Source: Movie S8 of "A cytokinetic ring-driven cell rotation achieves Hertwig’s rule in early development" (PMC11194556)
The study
The authors film early C. elegans embryos, dividing inside their eggshell, to find which forces set the orientation of the mitotic spindle relative to the cell's long and short axes. They alter microtubule pulling forces or myosin activity and follow the spindle.

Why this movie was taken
It is the reduced-myosin condition. The embryo carries nmy-2(ts), a temperature-sensitive allele of non-muscle myosin II that is functional at 15 °C and largely inactive at 25 °C. It was kept at the permissive temperature until the first division was complete, then shifted and imaged at 25 °C. It is compressed, so the anterior cell (AB) of the two-cell embryo has a long and a short axis in the dorsoventral/left-right plane. One panel: spinning-disc GFP::tubulin (microtubules, spindle) projected onto that plane, shown inverted, so dark means signal. Lifeact::mKate2 is present but not shown. Which image direction is the long axis is not labelled. Clock 00:00 to 06:34 (mm:ss), 43 frames, about 9 s apart. Scale bar 10 µm.

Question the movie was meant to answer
How does the AB spindle's length and orientation change, if at all, during division when myosin activity is reduced?

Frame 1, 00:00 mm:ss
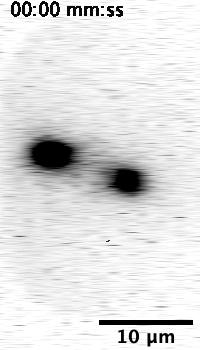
The subject is AB, the anterior cell of a two-cell C. elegans embryo, with its spindle in place. Two centrosomes nucleate microtubules. Some capture chromosomes, while astral microtubules reach the cortex, where dynein anchored through GPR-1/2 and LIN-5 is known to pull on the poles. Beneath the membrane, NMY-2 drives actin filaments to contract, powering cortical flow and the cytokinetic ring. In other work, chiral cortical flows skew the AB spindle during anaphase (PMC7394549). Compression gives AB unequal axes in this plane, so the spindle can sit along or across the long one. Inactivating NMY-2 after the first division asks whether the spindle still elongates and turns when actomyosin is weak but microtubule pulling should remain.

AB holds two dense GFP::tubulin asters about 8 µm apart, on a line tilted roughly 20° from the scale bar. Tubulin between them is weaker than at the poles but several times brighter than the surrounding cytoplasm, so microtubules already seem to bridge the gap; AB is probably in prometaphase or metaphase, although no chromosome marker confirms it. The larger-looking aster is saturated and probably lies nearer the objective, so the size difference may be optical. Cytoplasmic tubulin faintly outlines AB, about 30 µm across the scale-bar direction and clearly less along it. The spindle therefore starts close to AB's short axis.

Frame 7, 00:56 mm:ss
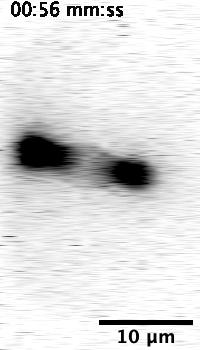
AB is probably passing from metaphase into anaphase. Its poles separate from about 8.2 to 9.6 µm, mostly because the larger aster shifts outward, and the gain continues across the interval. Tubulin signal between the poles dips and recovers without a net build-up, so this looks like a formed spindle starting to lengthen rather than one being assembled. The larger aster has changed from round to a wedge pointing at its partner, probably because its half-spindle of microtubules is now seen along with the centrosome. Without a chromosome marker, anaphase onset cannot be placed exactly.

Cortical dynein pulling on astral microtubules, outward sliding within the spindle, or both could drive the separation.

The pole-to-pole axis rocks between roughly 12° and 25° without a steady direction, so the slightly shallower final tilt is not a committed rotation. The spindle stays near AB's short axis. With NMY-2 reduced, a bipolar spindle is maintained and its poles begin to separate.

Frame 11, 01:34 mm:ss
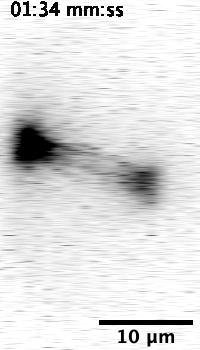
AB is probably in anaphase B, driving its spindle poles apart quickly. The pole-to-pole distance grows steadily from about 9.6 to 12 µm in 38 s, nearly 4 µm/min and faster than before, and both poles move outward. GFP::tubulin density retreats from the interior, leaving thin fibres that probably belong to the central spindle.

One aster dims and spreads across the spindle axis. In other C. elegans work, pericentriolar material expands and breaks up after anaphase onset, partly through cortical pulling (PMC5829501), which would fit the spreading. This aster is probably the deeper one and is moving deeper, so weaker light collection may account for part of the dimming; its partner remains saturated.

Elongation is therefore robust with NMY-2 reduced, consistent with dynein pulling, possibly aided by midzone sliding. The axis ends near 17–18°, within its earlier rocking, so no committed rotation accompanies it yet.

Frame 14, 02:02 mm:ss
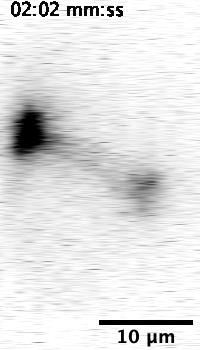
AB is continuing anaphase B at about 3 µm/min, only modestly slower than before, and its spindle is starting to tilt. The poles separate from about 12 to 13.3 µm.

The spindle axis steepens from about 18° to 25°, mostly in the last 10–20 s, as the poles shift in opposite directions across it. That suggests turning rather than drift of the whole spindle. The tilt only just reaches the top of the earlier rocking, and changing aster shapes blur the pole centres, so it is a tentative rotation. Its direction is toward AB's long axis. Residual myosin-driven flow or uneven dynein pulling could produce it.

The denser aster has lost most of its inward wedge and stretched across the axis, as its partner had begun to do. Flattening at both poles strengthens the case for cortical pulling on disassembling pericentriolar material. The fibres between them fade, probably as spindle microtubules depolymerize.

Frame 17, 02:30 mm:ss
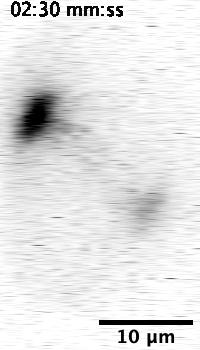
AB's spindle is now clearly rotating while it elongates. The axis steepens from about 25° to 39°, with similar steps in each frame and well beyond the earlier rocking, a rate near 30°/min. Both poles shift in opposite directions across the axis, which whole-cell drift would not produce. The denser aster's flattened plate tilts too, staying roughly across the axis, as if the pole and its pericentriolar material turn with the spindle.

The poles also separate from about 13.3 to 15.1 µm, close to 4 µm/min, so elongation has not slowed as rotation begins.

The turn carries the poles from AB's short axis toward its faintly outlined long axis. Dynein pulling on astral microtubules probably drives both motions, with elongation guiding the poles toward the roomier dimension. Residual NMY-2-driven flow remains possible, and nothing here reports either force. The fibres between the poles have almost vanished, and the fainter aster dims further, consistent with mitotic exit.

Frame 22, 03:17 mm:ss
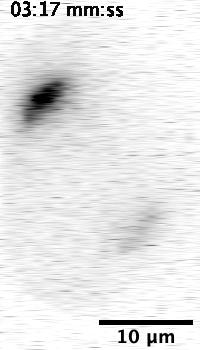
AB keeps turning its spindle as it elongates it, and the two motions look coupled. The axis steepens from about 39° to 54°, a slower turn than in the previous half minute (about 19°/min), while the poles separate from about 15.1 to 17.3 µm, nearly 3 µm/min. The poles come closer along AB's short axis, from about 12 to 10 µm, and spread along its long axis, from about 10 to 14 µm. Pure elongation would lengthen both, so the poles are swinging round, probably because the cortex confines them in the shorter dimension while dynein still pulls on their astral microtubules. Residual NMY-2-driven chiral flow could also contribute.

Both asters are now thin, parallel plates roughly perpendicular to the axis, each lying along the nearest part of the faint cell outline. The denser one narrows and keeps only a thin inward fibre that shows in some frames. This fits continued cortical pulling on disassembling pericentriolar material during mitotic exit, with a few spindle or midzone microtubules remaining.

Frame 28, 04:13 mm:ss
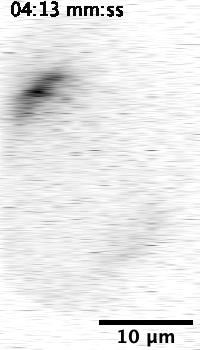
AB's spindle is turning more slowly while it continues to elongate. The axis steepens only from about 54° to 60°, with the later frames scattering between 57° and 62°, whereas the poles still separate from about 17.3 to 19.3 µm, roughly 2 µm/min. With the weaker pole so faint, the last few degrees are close to measurement error. The poles have probably moved far enough toward AB's long axis that further pulling mostly lengthens the spindle rather than turning it.

The denser aster thins and bows outward over 6–7 µm, and its partner spreads into a similar, faint arc of about 8 µm. Both arcs run roughly parallel to the nearest stretch of the faint cell outline, as if dynein were spreading pericentriolar fragments along a curved cortex during mitotic exit. Cytoplasmic tubulin is longest in the direction the axis has been turning toward, which favours alignment with AB's long dimension. A thin inward fibre still reappears intermittently at the denser pole, so some microtubules extend inward.

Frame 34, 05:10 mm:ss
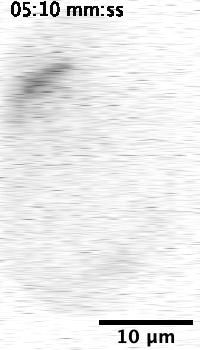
AB finishes most of its spindle turn while its asters disassemble. The pole-to-pole axis steepens from about 60° to 67° by roughly 04:32 and then holds near 67–68°, about 20–25° short of the long axis suggested by the faint outline. The poles keep separating, from about 19.3 to 21.1 µm, so elongation now proceeds without rotation. The fainter pole is only a diffuse arc, so these values are approximate. Dynein pulling on the remaining astral microtubules could sustain the elongation, but nothing here reports force, and weak residual NMY-2 flow is not excluded.

The denser aster loses about half of its GFP::tubulin peak signal and stays stretched into an arc, with a dim patch trailing at one end for several frames that may be a pericentriolar fragment. Microtubule loss at mitotic exit is the likely cause of the fading, because the dim cytoplasmic tubulin signal holds steady over the same time, leaving little room for bleaching. No furrow can be judged without a membrane marker.

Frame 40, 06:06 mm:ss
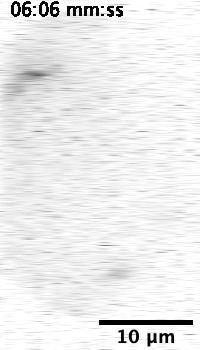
AB has left mitosis, and its daughter centrosomes are possibly appearing for the next cycle. The denser aster's broad arc breaks down and, by about 05:38, resolves into two compact tubulin foci roughly 2–2.5 µm apart, with a third, weaker patch at the far end of the old arc that fades by 06:06. The outermost focus dims and spreads by the end. The fainter pole also condenses, from a diffuse arc into one small spot that brightens from about 05:47 without moving shallower. In C. elegans zygotes, mother and daughter centrioles separate after anaphase onset as cortical forces tear the pericentriolar material apart (PMC3722485). That fits two foci, but three pieces at one pole mean at least one is probably a pericentriolar or microtubule fragment, and no centriole marker tells them apart.

The spindle's rotation appears to be over: the axis stays near 65–68°, with no trend beyond the uncertainty of locating a split pole. Pole separation still rises steadily, from about 21 to 23 µm, at nearly 2 µm/min, so the poles or their remnants keep moving apart after the turn has stopped. With NMY-2 reduced, elongation and a turn of nearly 50° have occurred. Neither residual myosin nor furrow success can be judged.

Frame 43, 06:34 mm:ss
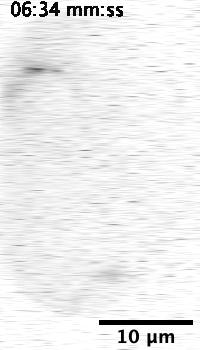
AB's spindle has reached a plateau. The poles stay about 23 µm apart and the axis holds at roughly 67–70°, the range reflecting which focus is counted as the split pole. This is expected once mitotic exit has removed most astral microtubules, leaving little for cortical dynein to pull on, although the interval is only 28 s.

The brighter pole remains two unequal tubulin patches, their peaks spreading from about 2.4 to 3.1 µm apart. That small gain fits separating daughter centrosomes, but the weaker patch is diffuse, so a dispersing pericentriolar fragment remains possible. The fainter pole stays a single compact spot, slightly weaker in the last frame, so its condensation is lasting and may be a centrosome remnant or a new small aster.

Dim cytoplasmic tubulin tapers to a rounded end a few micrometres beyond the fainter pole, and the cell's long dimension lies about 20° from the final spindle axis. AB's spindle has therefore swung most of the way from the short to the long axis without completing the alignment. Overall, with NMY-2 reduced, it lengthened from about 8 to 23 µm and turned about 50°. Full myosin activity therefore seems unnecessary for either motion to occur. Microtubule pulling is a likely driver, though this movie alone shows neither forces nor residual myosin activity.

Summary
AB's centrosomes nucleate microtubules that build the spindle, while astral microtubules reach toward the cortex, where dynein is known to pull. NMY-2 normally drives cortical contraction and flow, and here it should be largely inactive. At 00:00 two dense GFP::tubulin asters lie about 8 µm apart, tilted about 20° from the scale bar and so close to the short axis of AB, whose outline shows faintly in cytoplasmic tubulin. Microtubules already bridge them, so AB is probably near metaphase. The poles separate to about 9.6 µm by 00:56 and 12 µm by 01:34, in probable anaphase B, while the axis only rocks. From about 02:00 the spindle turns as it elongates, reaching about 39° and 15 µm at 02:30 and 54° and 17 µm at 03:17. Both asters become thin plates across the axis, probably as pulling spreads disassembling pericentriolar material. Rotation then slows and stops near 67° at about 04:32, but elongation continues, levelling off at about 23 µm only after 06:06. By then most tubulin signal has gone, as expected at mitotic exit, and the brighter pole has split into two patches.

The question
With myosin reduced, AB's spindle still lengthens from about 8 to 23 µm and turns by about 50°. The movie answers this clearly for the basic behaviour: 00:00 and 01:34 show elongation with little turning, 02:30 and 03:17 show both together, and 05:10 and 06:06 show elongation after the turn has stopped. Late values are approximate because the poles are diffuse, and projected length omits tilt out of the plane.

The turn brings the spindle toward AB's long axis but leaves it about 20° short. In the study's 25 °C control (Movie S7) the spindle swings from about 31° to nearly 90° in just over a minute, from 01:15 to 02:21, whereas the turn here peaks near 30°/min and takes more than two and a half minutes. That suggests myosin speeds and completes alignment, although this compares one embryo with one and they started at different angles. In other work, nmy-2(ts) left AB spindle elongation essentially unchanged but strongly reduced its skew (PMC7394549), which agrees in direction. The movie itself reports neither pulling force nor residual NMY-2 activity, so the driver of the remaining turn is inferred.

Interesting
1. AB's spindle turns only after it has elongated for over a minute (from 01:52). A confining cortex could convert outward pulling into rotation. In Movie S9, an opto-lin-5 spindle still turns late, but an opto-lin-5; nmy-2(ts) spindle stays across the short axis to the end at 02:30, which supports pulling as the driver here. The order is clear; the mechanism is a moderate-confidence guess. Segmenting the membrane in 3D, varying compression, and tuning LIN-5 in nmy-2(ts) embryos would test it.

2. Rotation stops about 20° short of the long axis near 04:32 while the poles separate for another minute and a half. Perhaps the torque falls as the poles leave the cell's flanks, or myosin-driven reshaping is needed for the last step. The stop is fairly clear, but the cause is a guess, and the faint cell outline limits the angle. Filming many nmy-2(ts) embryos with a membrane marker, starting from different angles, would show whether the shortfall is general.

3. The brighter pole's broad arc resolves by about 05:38 into two compact foci and a weaker third patch; two patches remain at 06:34, while the other pole condenses into one spot. They may be separating daughter centrosomes or pericentriolar fragments. The split is fairly clear, but its identity is uncertain. Co-imaging SAS-4 and SPD-5 into the next cycle would tell, and lowering cortical pulling would test whether force drives the split. The poles' unequal brightness is weaker evidence, because depth in the embryo probably causes much of it.

